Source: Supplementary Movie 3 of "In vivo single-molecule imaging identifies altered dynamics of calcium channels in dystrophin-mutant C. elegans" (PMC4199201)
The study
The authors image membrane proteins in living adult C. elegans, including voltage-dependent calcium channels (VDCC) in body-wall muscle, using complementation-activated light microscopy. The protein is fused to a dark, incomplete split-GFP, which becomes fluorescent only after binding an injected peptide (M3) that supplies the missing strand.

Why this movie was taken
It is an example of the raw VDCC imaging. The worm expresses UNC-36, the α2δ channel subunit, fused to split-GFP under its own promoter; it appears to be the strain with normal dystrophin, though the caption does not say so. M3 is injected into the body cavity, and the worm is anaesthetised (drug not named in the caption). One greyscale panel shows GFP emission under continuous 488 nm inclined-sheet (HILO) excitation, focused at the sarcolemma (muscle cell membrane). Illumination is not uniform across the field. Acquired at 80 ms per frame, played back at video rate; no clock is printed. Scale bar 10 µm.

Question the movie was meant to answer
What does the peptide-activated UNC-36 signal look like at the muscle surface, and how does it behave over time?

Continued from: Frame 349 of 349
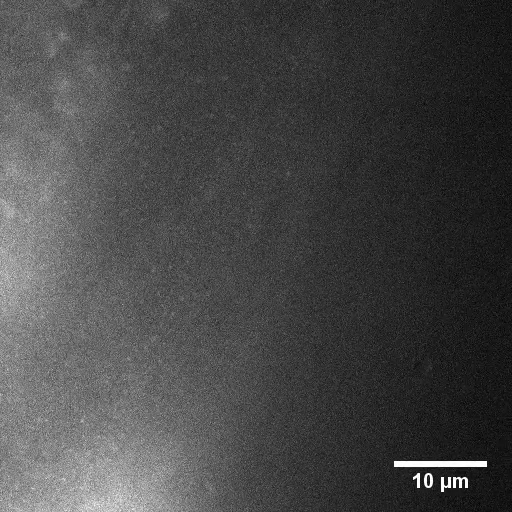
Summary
In worm body-wall muscle, voltage-dependent calcium channels admit the calcium that drives contraction, and UNC-36 is their α2δ subunit. Only tagged UNC-36 that has bound M3 fluoresces, so the movie samples activated subunits, not channel opening. The study shows the same recording elsewhere as a normal worm with levamisole-contracted muscles. At the start, many puncta fill an oblique muscle band. They keep their sites throughout, while the detectable set thins and individual signals fade and return. Cumulative GFP bleaching beneath blinking and excitation changes is the likeliest cause, because the haze stays bright. Twice, the muscle sheet shortens slightly and re-extends: by about 0.24 µm over 32 µm, peaking near 3.0 s, and by about 0.6 µm, reached near 25.5 s. Each is followed by a slide of the tissue, about 1 µm and then about 3 µm, that carries the puncta along. These are probably small twitches, although compression from elsewhere in the body cannot be excluded. Nothing shows that channels leave the membrane.

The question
The movie answers this well for appearance and partly for behaviour. Peptide-activated UNC-36 forms discrete, near-diffraction-limited puncta of unequal brightness, in rows, densest in frame 1. Over time most stay at fixed sites once tissue motion is removed: about two thirds of the puncta in frames 285-303 lie at sites occupied in frames 1-20, against about 15% expected by chance. In frames 85-200, trackable puncta show no growth in mean squared displacement between 0.4 and 1.6 s, so they are confined. The same arrangement is also recognisable before and after the last slide. Thinning is progressive; single frames such as 13, 31, 87, 131, 239 and 263 exaggerate it because puncta and haze dip together. The movie cannot give channel numbers or the mobile fraction: fast subunits would blur into haze, and exchange within a punctum is hidden.

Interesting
First, the puncta are ordered. Averaging the first frames gives a repeat of about 1.2-1.5 µm along oblique rows, close to the 1.0-1.5 µm between dense bodies (PMC12703992). UNC-36 may be anchored at or near them. Confidence in the rows is moderate to high and in the dense-body link low to moderate; co-imaging a dense-body marker would test it.

Second, signals return at fixed sites after going dark. About a fifth of the starting sites go dark for around a second or more and then recover, against under 2% of positions between sites. One member of a close pair in the lower band is visible until about frame 130, near background for several seconds, and back by about frames 231-240. An anchored subunit may blink, or a binding site may exchange subunits or acquire fresh M3. Return is fairly certain; its cause is not. Varying laser power, washing out free M3 and two-colour labelling could separate these.

Third, the muscle sheet shortens and re-extends without disturbing the puncta, around frames 26-45 and 304-337. This suggests UNC-36 is tied to a structure that deforms with the muscle, and that a levamisole-treated muscle can still twitch. The deformation is measured with good confidence; whether this muscle generated it is uncertain. Imaging muscle calcium alongside would test it.

